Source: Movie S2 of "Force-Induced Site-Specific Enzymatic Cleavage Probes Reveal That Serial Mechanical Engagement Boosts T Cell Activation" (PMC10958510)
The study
The authors build DNA hairpin force probes, anchored to glass and carrying an antigen (pMHC), that unfold when a T cell receptor pulls hard enough. A "locking strand" of DNA binds the opened hairpin; in other experiments an enzyme then cuts it. They use them to study how force duration affects signalling in OT-1 transgenic T cells, whose receptors recognise the ovalbumin peptide SIINFEKL (N4).

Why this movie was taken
To image pulling on single probes on a surface with very sparse antigen, with ICAM-1 added to help cells adhere. It uses a 4.7 pN short-stem probe and a 15-nt locking strand that binds weakly, so opened probes stay open long enough to be imaged but not permanently. Left: greyscale view of the cell (imaging mode not stated in the text provided). Right: fluorescence tension signal; bright spots report opened probes (which dye is not stated). Printed clock 0 to 180 s, 19 frames, so about 10 s apart. Scale bar length not given.

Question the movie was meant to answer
Where and when do single-probe tension signals appear relative to the cell, and how long does each last?

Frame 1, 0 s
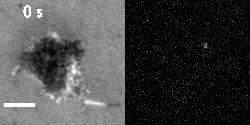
An OT-1 T cell has spread on glass carrying ICAM-1, which its integrin LFA-1 can grip, and very sparse pMHC. Its receptors bind individual pMHCs, and in T cells generally actin flow and protrusions load those bonds with piconewton forces. Here a pull above about 4.7 pN unfolds the hairpin under the antigen, and the weak 15-nt locking strand then holds it open for a while. A spot therefore reports that a receptor has pulled hard enough; its duration combines the pull with the time the lock stays bound, so it is not simply the bond lifetime.

The cell is already attached and irregularly polarised. If the greyscale view is interference reflection, as its contrast suggests, the dark area is membrane held close to the glass, and the bright, mottled flank is membrane lifted further away, perhaps a rear or poorly attached side. A thin bright process beyond that flank may be a tether or retraction fibre.

One probe-sized signal stands above the speckled noise. It maps to the outer part of a lobe at the contact's margin, next to the lifted flank, rather than to its centre. This suggests a receptor there has opened a probe, probably under a protrusion, but when it opened is unknown because it is present from the start.

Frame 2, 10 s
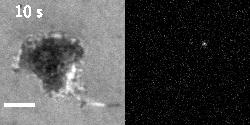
The T cell is extending its contact on the side away from the lifted flank. Within 10 s the gap between its lateral projection and its top edge has filled with greyer, mottled membrane behind a thin bright rim, as expected of a fresh lamellipodium that is not yet uniformly close to the glass. Actin polymerisation probably drives this advance, with LFA-1 on ICAM-1 giving it grip. The opposite, narrow end has scarcely moved and the bright flank and trailing process remain, which fits a rear on that side.

The tension signal persists near the outer edge of the upper lobe, while no clear second spot appears under the new membrane. Its centre has shifted inward and toward the top edge by more than half its own width, while marks on the glass stay put. That is more than noise in locating the spot should give and far more than an opened hairpin could stretch, so it need not be one probe fixed at one point; a loosely held probe or a handover to a neighbour are both possible. Signal is present at both time points, but a receptor may have pulled throughout or let go while the locking strand held the hairpin open. New contact alone has not produced a detectable opening: antigen is sparse, and a receptor must first find one.

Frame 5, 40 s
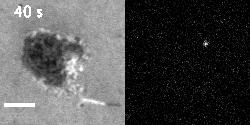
The T cell is reshaping its contact, turning a triangular footprint into a rounder one. The membrane newly laid down at the upper corner has darkened, which fits close apposition to the glass if this is interference reflection. The lateral projection beside it, still present at 30 s, has withdrawn by 40 s, so that part of the earlier advance did not hold. The narrow end has broadened and shortened. Meanwhile lifted membrane has cut inward below the upper lobe, leaving it as a slender arm. Actin-driven protrusion at some edges and actomyosin contraction at others probably drive this.

The tension signal still lies near the tip of that arm. Its total brightness holds level through 30 s and then rises by about half at 40 s. A second opening close by, or a change in the dye or its height above the glass, could each explain that rise, so it cannot be read as release and re-pulling. The signal has outlasted considerable remodelling nearby, either through continued or repeated pulling or because the locking strand preserves an earlier opening. One receptor bond is unlikely to anchor the arm; LFA-1 on ICAM-1 more plausibly does.

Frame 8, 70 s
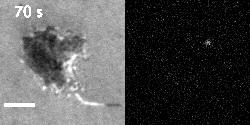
The T cell is re-spreading at the front while its trailing side thins out. The slender arm has broadened into a flat lobe from 50 s, the far upper corner has sharpened, and a small protrusion has pushed out from the top edge by 70 s. The opposite flank meanwhile drew in, restoring a triangular footprint. Local actin assembly and actomyosin contraction probably alternate around the margin. The lifted membrane has condensed into a narrow strand, and the trailing process has lengthened and bent toward the cell with its far end fixed. That strengthens the retraction-fibre reading: membrane held on the glass as the rear pulls away.

A tension signal remains at the lobe's outer tip in every frame, bright at 50 s and dimmer at 60 s. Since 40 s it has shifted outward by somewhat more than half its width while the fibre's anchored end stayed put. A firmly anchored probe should not travel, and the shift is too large and too steady for noise in locating the spot. A handover to a neighbouring probe, or a receptor carrying a loosely held probe outward with the lobe, are both possible; a single opening lasting 70 s is not proven.

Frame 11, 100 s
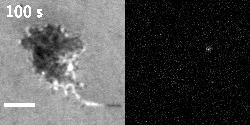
The T cell is pulling its narrow end and lower flank away from the glass while holding its upper contact. Between 70 and 100 s the lower flank draws inward, leaving the far upper corner as a separate stubby lobe. By 100 s the membrane near the narrow end is paler and more mottled, which fits weaker apposition if this is interference reflection. Actomyosin contraction and loss of LFA-1 grip probably drive this. The retraction fibre keeps its fixed outer end, but its base is now looped, perhaps slack.

The tension signal persists, bright at 90 s and dimmer at 100 s, but changes course. Having moved outward until 70 s, it now travels along the upper lobe's edge toward the lifted membrane, by nearly two spot widths or about a fifth of the scale bar in 30 s. The lobe's tip leans the same way, so the signal partly follows the cell's edge. The receptor may be dragging a probe that is loosely held or detached from the glass; successive neighbouring probes are less likely at this antigen density. On fluid membranes, by contrast, T cells are known to transport single tension sensors once force begins (PMC12426984). Persistence alone therefore does not prove continuous pulling above 4.7 pN.

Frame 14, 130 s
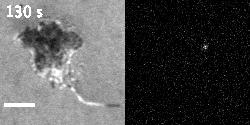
The T cell is retracting its rear and shifting its contact toward the opposite edge. The lower contact shrinks stepwise from 100 to 130 s, and lifted membrane gathers where the narrow end had been. The upper margin meanwhile advances slightly, and the lobe under the signal swings back up, fills out and darkens by 130 s, consistent with closer apposition. Rear actomyosin contraction with front actin assembly probably drives this. The looped base of the retraction fibre straightens while its outer end stays fixed, so slack has probably been taken up as the rear withdraws.

The tension signal remains in every frame, diffuse at 110 and 120 s and more compact at 130 s, but now shifts back inward along the lobe's lower rim by about one spot width. It reverses as the lobe above it does. A receptor dragging a loosely held probe with the actin network could produce this; turnover between neighbouring probes remains possible and could also spread the signal. The signal survives rear detachment, but a weak lock could still be prolonging it between pulls.

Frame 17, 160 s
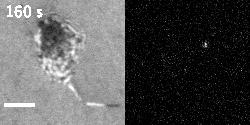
The T cell is losing grip on both sides and collapsing its close contact into a compact patch, nearly halving the dark contact area between 130 and 160 s. The far lateral lobe narrows at 140 s, leaves only a faint isolated remnant at 150 s and is gone by 160 s, so its last adhesions probably gave way to actomyosin contraction. The rear keeps peeling, with a broader apron of bright, mottled membrane. The lobe over the probe holds until 150 s, then turns pale and patchy, consistent with lifting. The retraction fibre's outer end stays fixed; its apparent gap could be a break or a height giving no interference contrast.

The tension signal shifts outward by 140 s and then drifts back inward by 160 s, in small steps like its earlier ones, and now lies beneath the lobe's lifting margin. It neither leaves with the far side of the contact nor fades as the membrane above it lifts. Its continued small movement still argues against one rigidly fixed probe. A receptor may still be pulling through a remaining membrane attachment, or the locking strand may be holding open a hairpin already released.

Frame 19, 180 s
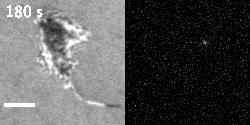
The T cell is lifting its upper lobe off the glass and extending it as an arm, while the close contact beneath the body goes on shrinking. By 170 s the lobe is a pointed, bright-edged arm with concave sides that reaches about a quarter of the scale bar beyond the lobe's earlier edge, so it has been pushed or stretched outward as well as raised. LFA-1 on ICAM-1 probably holds its few remaining attachments. Meanwhile a small part of the mottled apron darkens into a strip reaching toward the retraction fibre by 180 s, so some close contact has returned there if this is interference reflection, though less than was lost from the rear. The fibre is continuous at 170 s, so its earlier gap was a height effect, not a break.

The tension signal weakens at 170 s and again at 180 s, its lowest level in the sequence. It does not follow the arm outward but stays along the lower rim, well short of the tip, which argues against a probe carried by that tip. A receptor there may still pull through a small attachment, or the locking strand may be preserving an earlier opening. The signal appears in every frame, with neither start nor end captured, so it spans at least 180 s only if it is one probe; how long the receptor actually pulled remains unresolved.

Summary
An OT-1 T cell grips ICAM-1, probably through LFA-1, while its receptors test sparse pMHC. A receptor pull above about 4.7 pN opens a hairpin, and the weak 15-nt lock prolongs the signal.

The already spread cell kept remodelling. It advanced at 10 s, rounded by 40 s, and re-spread its upper lobe while its flank drew in by 70 s. Its rear retracted between 100 and 130 s, shifting the contact away from a retraction fibre whose outer end stayed fixed. By 160 s the far lateral lobe had gone and close contact had nearly halved since 130 s. By 180 s the upper lobe had become a lifted arm reaching beyond its earlier edge, and only a small patch of close contact had returned toward the fibre. Actin assembly and actomyosin contraction probably drove these changes.

One tension signal appeared in every frame, near the upper lobe's outer margin. It moved outward until 70 s, along the lobe's edge toward the lifted flank until 100 s, then back, ending about one spot width from its start. It partly followed the lobe's tip between 70 and 130 s, but not the arm's later extension.

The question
The movie answers this partly. Location is clearest: the signal lies under the outer upper lobe (0, 40 s), at its rim beside lifted membrane (100, 130 s), then along the lifted arm's lower rim, short of its tip (180 s). It is peripheral throughout, but this is one signal under one cell. On surfaces dense with probes, migrating OT-1 cells pull on antigen mainly in the focal zone and on ICAM-1 mainly in the lamella (PMC8880789); one signal cannot test that pattern.

Timing is unresolved. The signal is present at 0 s and still at 180 s, where it is weakest, so neither opening nor loss was captured. It lasts at least 180 s only if it is one probe. Brightness changes, real movement and 10 s sampling leave replacement possible, and the lock can outlast a pull, so receptor pulling time cannot be read directly.

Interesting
The tension signal moves by up to about a fifth of the scale bar in 30 s and then comes back. The movement exceeds both localisation error and drift of the glass, so I am fairly confident of it, but not of its cause. A receptor may have displaced a loosely held probe, neighbouring probes may have taken turns, or the fluorescence may be carried by the cell. In the authors' wider view of the same field, weaker signals under two neighbouring cells shift as those cells move, which keeps the last option open. Faster imaging with fluorescent marks bound to the glass, bleaching-step analysis and antigen-free controls would separate these.

The signal survives while membrane above it lifts into an arm. A small receptor-bearing attachment may remain, or the lock may preserve an old opening. I am confident of the coincidence, not the cause. Comparing locking strands with different unbinding rates, and adding an unlocking strand as the lobe lifts, would test this.

The retraction fibre keeps its outer end while its base loops, straightens and later lies beside renewed close contact. It may store membrane or guide re-spreading. The fixed end is fairly certain; guidance is a guess. Membrane and LFA-1 labelling with laser cutting of the fibre could test it.

